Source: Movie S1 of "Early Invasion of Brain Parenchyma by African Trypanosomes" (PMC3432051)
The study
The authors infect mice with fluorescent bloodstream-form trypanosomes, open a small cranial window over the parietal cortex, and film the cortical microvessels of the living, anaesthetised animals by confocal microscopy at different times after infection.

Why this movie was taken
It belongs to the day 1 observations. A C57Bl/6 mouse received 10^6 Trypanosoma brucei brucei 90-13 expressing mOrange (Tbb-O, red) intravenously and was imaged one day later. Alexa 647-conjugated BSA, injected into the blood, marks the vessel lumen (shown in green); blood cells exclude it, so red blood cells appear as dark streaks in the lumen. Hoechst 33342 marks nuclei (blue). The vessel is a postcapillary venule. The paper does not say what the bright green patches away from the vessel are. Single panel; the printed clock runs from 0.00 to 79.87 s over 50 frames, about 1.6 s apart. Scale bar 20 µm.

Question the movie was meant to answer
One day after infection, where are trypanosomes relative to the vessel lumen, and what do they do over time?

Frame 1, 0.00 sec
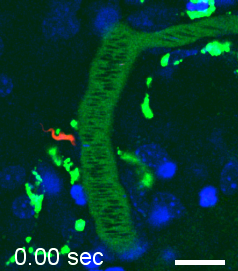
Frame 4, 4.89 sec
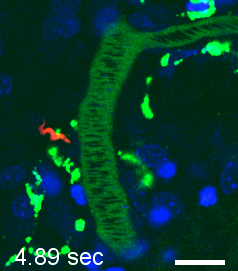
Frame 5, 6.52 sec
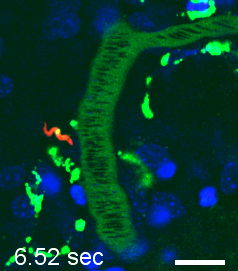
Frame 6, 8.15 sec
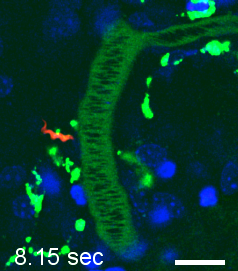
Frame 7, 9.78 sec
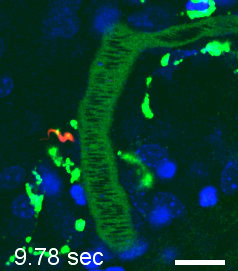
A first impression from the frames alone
A constantly beating parasite stays tethered in territory to one tracer spot without a fixed attachment point. Seen: the body overlaps or borders the same small spot in nearly all frames and clears it only briefly (about frames 12, 24 and 29). Different parts of the body lie on the spot through several end-for-end turns, and the spot does not visibly move. Known: trypanosomes with little resistance can tumble without net travel. Inference: the parasite could be in a small pocket, in sliding contact with an unlabelled host cell that contains the spot, or simply tumbling in place. The co-signal puts the two within one optical section, but does not show contact.

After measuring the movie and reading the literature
Parasite writhes in place; green spot seems incidental
One sleeping-sickness parasite outside a brain vessel writhes in a small patch for 80 seconds beside a green spot, but one parasite in a second movie stays just as local inside a dark hole with no such spot nearby, so the spot is not needed to explain it.

What could not be tested comes first: there is no depth, no cell label, and the background of this movie is clipped, so neither contact with a host cell nor a pocket round this parasite can be seen.

What is seen is one trypanosome that overlaps one small tracer spot in 45 of 50 frames and is within 1.5 px in 49. Its centroid wanders only 2.2 µm rms and its displacement levels off. It turns end for end about four times by eye, and the body part nearest the spot varies over about half its length, so it is not anchored at one point. The spot is not quite still: it creeps about 0.9 µm relative to two neighbours, smoothly, without following the parasite in y, where a planted coupling was detected. In x the correlation is -0.30 without a control.

Is the spot special? A copy placed at the same distance from the territory centre in any direction is touched in 94-98% of frames, against 98% seen, and overlapped 48-76%, against 54%. So given the territory, the contact is geometry. This does not say what set the territory, and the spot lies only 1.3 µm from its centre.

Movie S2 supplies the better test, in one parasite. It is dividing, stays equally local (2.3 µm rms, similar displacement curve), and has no bright green object within 5.9 µm. Its territory coincides with a lobed hole that excludes tracer, 11 grey levels against 27.5 around it. Similar holes without parasites exist in that field. The S6 parasite wanders the same fraction of its length (0.14), but green signal in its territory prevents using it as a spot-free control; S4 is too short; the S10 parasite departs (0.44). So 2 of 5 other movies show lasting locality, 1 shows the opposite, and 1 shows it clearly without a spot.

I therefore favour a pocket or loose gap (about 60%) with an incidental spot. Free tumbling (25%) and sliding contact (12%) remain open. The reader's pocket and tumbling options survive; the title's tether to the spot has no specific support.

The paper says only that these parasites are motile near postcapillary venules. Fig 1 prints a frame of this movie and Fig 2 the S2 hole without remark. The nearest work opened is T. carassii in zebrafish, which tumbles, pins itself between cells and drills at dead ends; T. brucei reverses its beat in artificial meshes. What is new is the setting, plus one hole in one movie, whose origin and effect are untested.

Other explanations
1) Tumbling without walls (about 25%). For: alternating beat without resistance gives tumbling (PMC3499580); S1 shows no wall. Against: MSD levels off; the S2 territory matches a hole; S10 moves off (MSD 80 µm2 at lag 32; rms 0.44 body lengths), though it is another strain and time point and detected in only 42/50 frames.
2) Sliding contact with an unlabelled host cell containing the spot (about 12%). For: 49/50 frames within 1.5 px, at the top of the geometric range; the spot is near the territory centre; the spot creeps while neighbours do not follow; weak x correlation of -0.30. Against: no coupling in y; overlap of 54% is below the null median; S2 is equally local without a spot. Full overlap (frames 5, 28, 44-46, 48) cannot separate contact from passage above or below.
3) Fixed tether (about 2%). Against: the body part at the spot changes freely.
4) Artefact (about 1%). No duplicate frames; drift at most 0.05 px in sampled frames. Red-to-green bleed exists (64 against a floor of 38) but the spot persists when the parasite is clear of it.

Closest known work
Nearest: PMC6759355 (opened). T. carassii in zebrafish tissue tumbles, pins itself between cells, whips round end for end, drills at dead ends and can enlarge the space between cells; it can anchor by its posterior end. Same: tumbling and reversal in tight gaps. Differs: species, host, not brain; anchoring there uses a fixed body point, absent here. Left as new: the setting (T. brucei beside a mouse cortical venule) and the S2 dark hole, one parasite.
PMC3499580 (opened): T. brucei tumbling without resistance and beat reversal in pillars and collagen; in vitro.
PMC4400075 (opened): T. b. brucei displacement in mouse dura, shorter as infection proceeds; saw only intravascular parasites in superficial parenchyma, which disagrees with this paper on location.
PMC10745224 (abstract only): T. brucei in microfluidic traps.

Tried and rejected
Fixed pivot: rejected. Parasite pushing the spot: none found in y with a positive control; x weak (-0.30), no control. Spot as preferred site: overlap not above the null, touch at its top; neither test can tell what set the territory. S1 dark pocket: not testable. S6 as a no-spot control: withdrawn, because its territory reaches a median green of 94, above the frame's 99th percentile of 86; parasite bleed may explain it, not tested. S6 has no detectable bar, so only its ratio to body length is used. S4 has 14 frames and diffuse green leak nearby, so it is not a clean control. First S2 plot had flipped contours; redone. No z-stack or simulation.

